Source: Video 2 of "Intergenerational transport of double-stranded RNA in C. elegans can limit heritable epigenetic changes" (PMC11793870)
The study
The authors follow how double-stranded RNA moves from a parent worm's circulation into the germline and progeny, and what depends on the RNA importer SID-1. One gene they study, sdg-1, lies within a retrotransposon. They tagged its protein with the red fluorescent protein mCherry at the endogenous loci to see where it is.

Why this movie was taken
It is part of the basic description of where SDG-1 is found in the living germline and early embryos. It films a zygote in utero in an adult animal expressing SDG-1::mCherry; neighbouring tissue and embryos are also in view. It is a single panel with inverted greyscale: darker means more mCherry fluorescence. There is no separate marker for nuclei or membranes. The authors caution that dark extracellular-looking spots around the proximal germline may be non-specific, and that spots in the intestine are likely autofluorescence. Scale bar 20 µm. No clock is printed and the frame interval is not known here; the file has 130 frames but only about 13 distinct images.

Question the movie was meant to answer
Where is SDG-1::mCherry within the zygote, and does its distribution change over time?

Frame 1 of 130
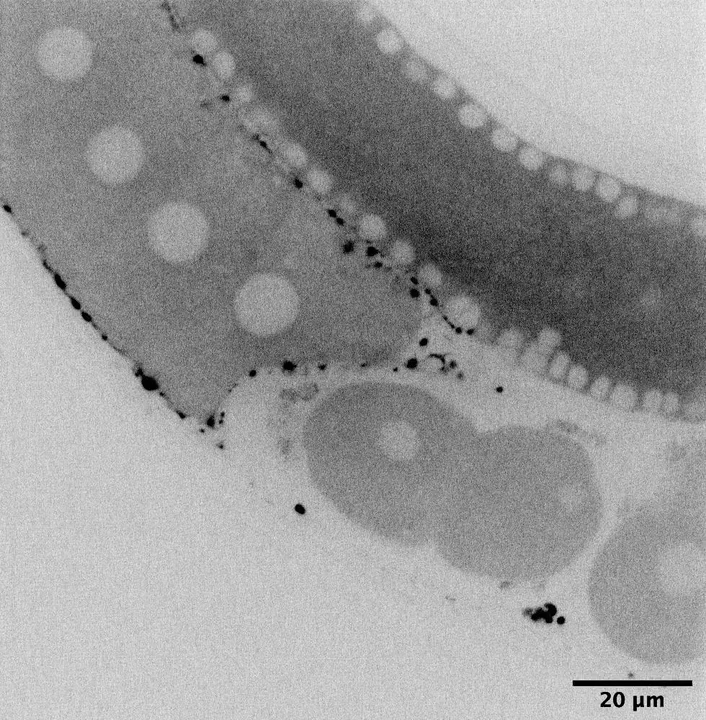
The adult hermaphrodite's gonad works as an assembly line. Germ nuclei line a shared cytoplasmic core, the rachis, which feeds the growing oocytes. Mature oocytes queue in single file, pass through the spermatheca, are fertilized there, and begin development in the uterus. SDG-1::mCherry is made from the endogenous loci, so its signal reports where the protein accumulates, and the movie asks whether that changes as the zygote progresses.

At present SDG-1 is mostly cytoplasmic. It is most concentrated in the syncytial germline, lower in the oocytes and lower again in the embryos: the zygote has roughly 70% of the oocyte signal and its neighbour about half, though depth in the animal may exaggerate this. The embryos' supply is probably largely inherited from the oocyte. Germ-cell nuclei and the roughly 10 µm oocyte nuclei stand out as pale discs, so SDG-1 is depleted from them.

The zygote shows a clear pale nucleus in the half nearer the oocytes, a fainter pale area near the opposite end, and a constriction between. This fits pseudocleavage, with the oocyte pronucleus in focus and the sperm pronucleus partly out of plane. A two-cell embryo would look similar, but no boundary crosses the constriction. The neighbouring embryo also has a pale nuclear area. The intense spots around the proximal oocytes may be non-specific and are weak evidence for SDG-1.

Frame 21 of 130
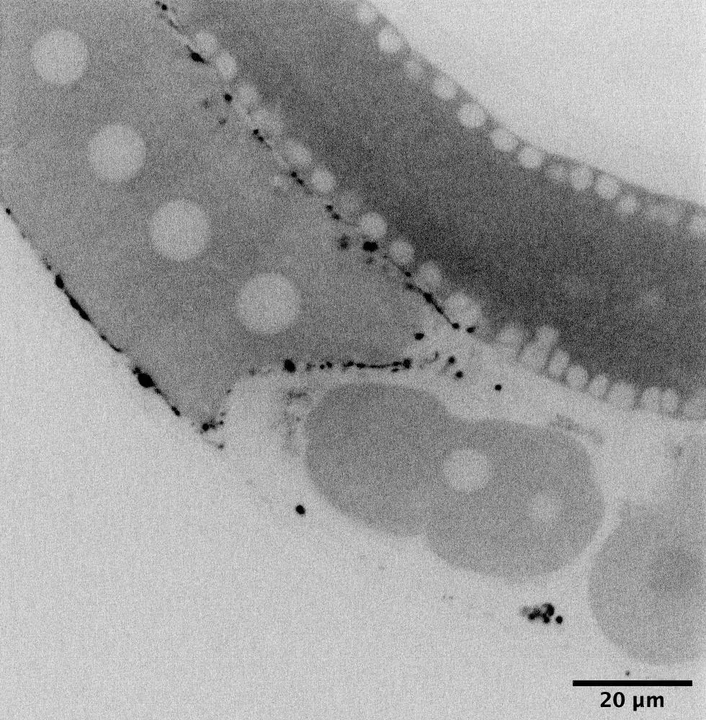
The zygote is bringing its parental genomes together. The oocyte pronucleus has travelled about 12 µm through the constriction toward the sperm pronucleus, covering more distance in the second half of the interval, while the sperm pronucleus has moved a few micrometres inward. A nucleus crossing the waist rules out the two-cell alternative and supports pseudocleavage. In other studies, dynein pulls the oocyte pronucleus along microtubules from the sperm centrosomes, and the sperm end becomes posterior. Both pronuclei still exclude SDG-1, so migration alone does not admit it.

The neighbouring embryo shows the opposite: its pale nuclear area first faded, then became richer in SDG-1 than the cytoplasm. Focus drift could hide a nucleus but would hardly create this enrichment. The cell is probably entering mitosis, with its nuclear envelope becoming permeable. Mixing alone would only equalize levels, so SDG-1 may bind chromatin or spindle, or collect where organelles are excluded; no marker here separates these.

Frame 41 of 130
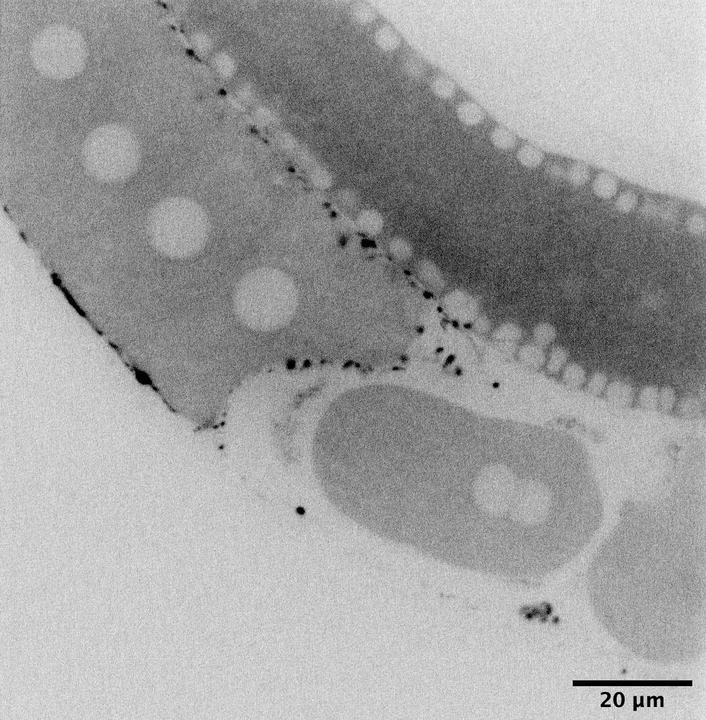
The zygote's two pronuclei have met and now lie pressed together in the presumed posterior half. The oocyte pronucleus closed most of the gap in the first part of the interval; afterwards the joined pair edged only 1–2 µm toward the cell centre. This is probably the start of centration, in which, in other studies, dynein pulling on microtubules moves the pair to midcell and rotates its centrosomes onto the long axis. The sperm pronucleus looks larger and clearer, through growth, better focus or both. The pseudocleavage furrow has relaxed without dividing the cell, as expected when cortical actomyosin contraction subsides.

Both pronuclei still exclude SDG-1, so meeting does not admit it; their envelopes probably remain effective barriers.

In the neighbouring embryo, the SDG-1-rich patch persisted midway, then vanished, leaving uniform cytoplasm in this plane. The enrichment is therefore apparently transient, consistent with passage through mitosis, although the structure may have left focus and no division is visible.

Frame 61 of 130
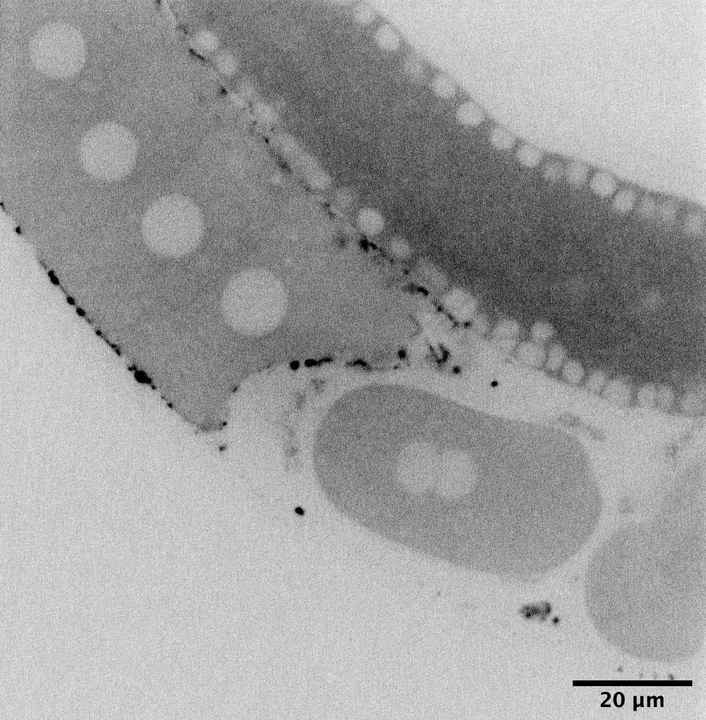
The zygote is centring its joined pronuclei. The pair travelled about 13 µm from the presumed posterior half toward the opposite pole, at a similar pace through both halves of the interval, and now lies at or slightly beyond midcell. That distance and direction strengthen the centration reading; cytoplasmic dynein pulling along centrosomal microtubules is the likely motor. Rotation is not evident: the line joining the pronuclei still runs roughly along the long axis. Because centrosomes normally sit in the groove between the pronuclei, theirs probably remain transverse, though they are unlabelled.

Both pronuclei still exclude SDG-1 while the surrounding cytoplasm stays evenly filled, so neither pairing nor transport changes its distribution. Their envelopes have probably not yet become permeable for mitosis.

The neighbouring embryo shows no SDG-1-rich patch or pale nucleus in this plane. Its outline looks more indented, but without a visible boundary this could be early cleavage or just shifting. The most proximal oocyte keeps a sharp nucleus, so its envelope remains intact.

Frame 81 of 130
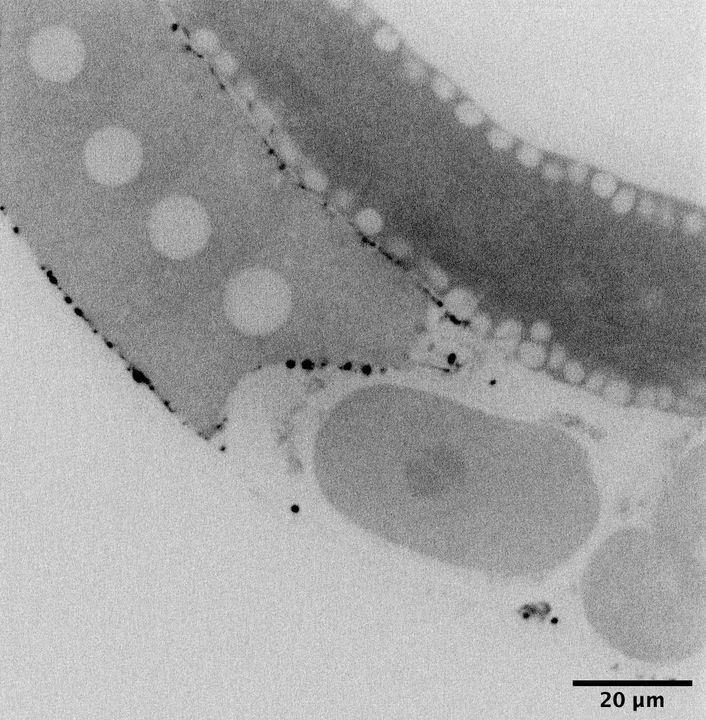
The zygote has probably entered its first mitosis, and SDG-1 has gained access to the space its pronuclei occupied. The paired pronuclei first lost their contrast, as SDG-1 there matched the cytoplasm, and then a patch about 10 µm across became roughly a quarter richer in SDG-1 at nearly the same position. Nearby oocyte nuclei still exclude SDG-1, so the change is specific to the zygote. Focus drift might explain the loss of contrast, but not the later enrichment.

This repeats the neighbouring embryo's sequence, strengthening the link to the cell cycle. Envelope permeabilization would let SDG-1 equalize; exceeding the cytoplasmic level requires retention or preferential partitioning. In other studies of this zygote, tubulin and dynein regulators accumulate in this nascent spindle region, whereas the cytosolic protein MEX-5 enters without obvious accumulation [PMC9273622]. The patch is broad, unlike a thin chromosome plate, which favours that region over tightly chromatin-bound protein. It has two lobes lying side by side across the cell, with a paler seam roughly along the long axis. The pronuclear pair has therefore probably turned, which would place the centrosomes for a longitudinal spindle.

The neighbouring embryo's indentation has deepened beside a rounder lobe, making cleavage more likely.

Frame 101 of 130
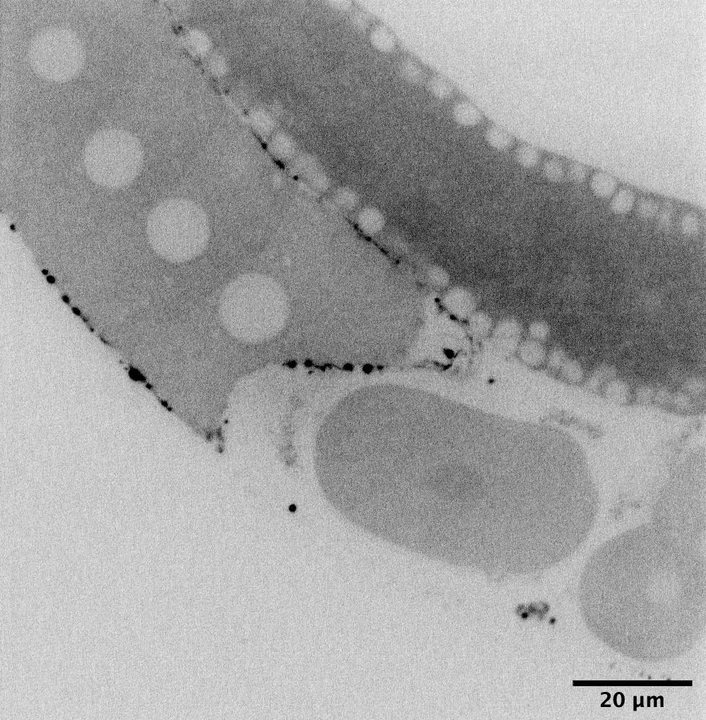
The zygote is probably forming its first mitotic spindle, and SDG-1 is redistributing with it. The broad, roughly round SDG-1-rich region weakened and became hollow, with a rim around a paler interior, then narrowed to an oval about 10 by 6 µm, elongated roughly along the cell's long axis. This oval is fainter than the first patch but no fainter than the hollow stage, so SDG-1 has not simply gone on leaking away. The shape favours a spindle-associated space over a simple chromatin coat, and suggests the spindle axis is now longitudinal, although neither tubulin nor DNA is labelled. The patch also moved about 4 µm toward the presumed posterior and now lies near midcell. That could be early spindle displacement, which in other studies follows stronger posterior cortical pulling, but drift in focus may contribute. No cleavage furrow is visible.

The neighbouring embryo's round lobe has developed a pale nuclear area that grew from about 5 µm when first distinct to 6–6.5 µm. A daughter nucleus is probably reforming after division and excluding SDG-1 again, so the enrichment appears reversible. Oocyte nuclei still exclude SDG-1.

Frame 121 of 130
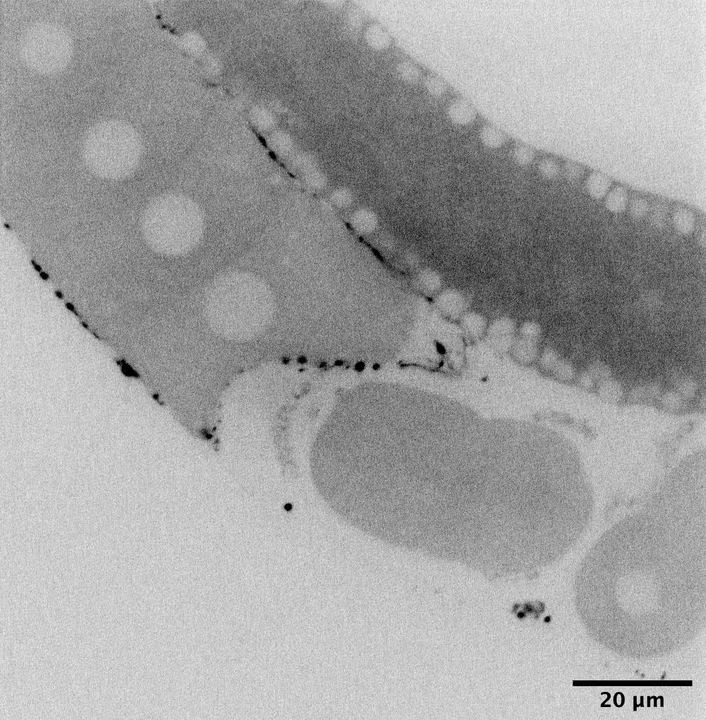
The zygote is probably passing through anaphase and beginning to cleave. SDG-1's oval patch stretched midway into a faint band about 20 µm long, reaching toward the presumed posterior, and has now thinned to two weak concentrations about 13 µm apart. This is what an elongating spindle would produce if SDG-1 stays in its space, and both remnants exceed the cytoplasm by only about a tenth. In other studies, tubulin-sized proteins concentrated in the C. elegans meiotic spindle space also disperse at anaphase [PMC11222656]. One flank has gained a sharp notch near midcell, between the two remnants, consistent with an early cytokinetic furrow. It has not crossed the cell, and uterine pressure could also dent it. No daughter nuclei are visible yet.

The most proximal oocyte is changing too. Its nucleus, previously as pale as the others, has begun to fill: SDG-1 there rose from about 53% to 61% of the cytoplasmic level, while the next oocyte's stayed near 49%. Its edge is still sharp, so defocus is unlikely. The oocyte is probably starting maturation, its nuclear barrier loosening or SDG-1 import increasing.

The neighbouring embryo's nucleus grew from about 6.4 to 7.6 µm and excludes SDG-1 more clearly, as expected of a reformed nucleus expanding. Its indentation has become shallower, probably as daughter cells flatten together.

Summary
The gonad loads oocytes with SDG-1, and after fertilization the zygote's cell cycle controls SDG-1's access to the nuclear space. The frame interval is unknown and only 13 distinct images exist, so times are frame numbers. At frame 1 the zygote was in probable pseudocleavage, with separated pronuclei that excluded SDG-1. The oocyte pronucleus crossed the waist by frame 21, the pronuclei were touching by frame 31, and by frame 61 the pair had moved about 13 µm to near midcell, probably pulled by dynein. SDG-1 stayed out throughout. By frame 71 the pronuclei had lost contrast and by frame 81 an SDG-1-rich patch had replaced them, consistent with envelope permeabilization at mitosis. The patch was hollow at frame 91, a longitudinal oval at 101, a faint band about 20 µm long at 111, and two weak remnants beside a midcell notch at 121, suggesting anaphase elongation and early furrowing. The neighbouring embryo was ahead: its patch appeared by frame 21 and was lost by frame 41, and a nucleus excluding SDG-1 was clear by frame 91 and larger by frame 121. Oocyte nuclei excluded SDG-1 until the last frames, when the most proximal one began to fill.

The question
SDG-1::mCherry is mainly cytoplasmic in the zygote, and its distribution changes with the cell cycle. The pronuclei exclude it during migration, meeting and centring (frames 1–61). It then becomes enriched where they lay (frame 81), forms an elongating patch (frames 101–111) and has nearly dispersed by frame 121.

The movie answers where SDG-1 is, and that it changes, clearly at the level of cytoplasm versus nuclear region. It answers only partly what the patch is, because DNA, tubulin and membranes are unlabelled. Here, renewed exclusion is seen only in the neighbouring embryo. In Video 3, apparently the same animal later, the zygote has become two cells whose nuclei exclude SDG-1.

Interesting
1. SDG-1 exceeds the cytoplasmic level in the mitotic region, which equalization alone cannot explain. It may bind spindle or chromatin components, or be concentrated because organelles are kept out, as proposed for tubulin-sized proteins in C. elegans oocytes [PMC11222656]. Not every protein does this: MEX-5 enters without obvious accumulation [PMC9273622]. The enrichment is convincing; the cause is open. Image it with tubulin, histone and membrane markers, and compare mCherry alone.

2. The nucleus of the most proximal oocyte starts to admit SDG-1 at the end, rising to about 61% of the cytoplasmic level while its neighbour stays near 49%. In Video 3 the corresponding nucleus holds about 1.6 times the cytoplasmic level. Oocyte maturation and mitosis may therefore use the same route: a loosened envelope, then retention. The rise rests on the last two or three images, but the edge stays sharp. Add a leak marker to separate import from envelope breakdown.

3. SDG-1 forms no obvious granules in the zygote, but its signal falls smoothly by about 15–20% from presumed anterior to posterior. A similar fall crosses the cell away from the gonad, so depth or scattered light is as likely as polarity. Whether the daughters inherit equal concentrations is open. Measure both halves in volumes with a uniform cytoplasmic fluorophore.

4. SDG-1 is more concentrated in the syncytial germline than in oocytes, and lower again in embryos. Reduced synthesis, turnover or dilution during oocyte growth could explain this. The germline–oocyte difference is consistent across frames; the embryo drop is less certain because depth affects brightness. Compare with a uniform germline fluorophore, and measure turnover by photoconversion.

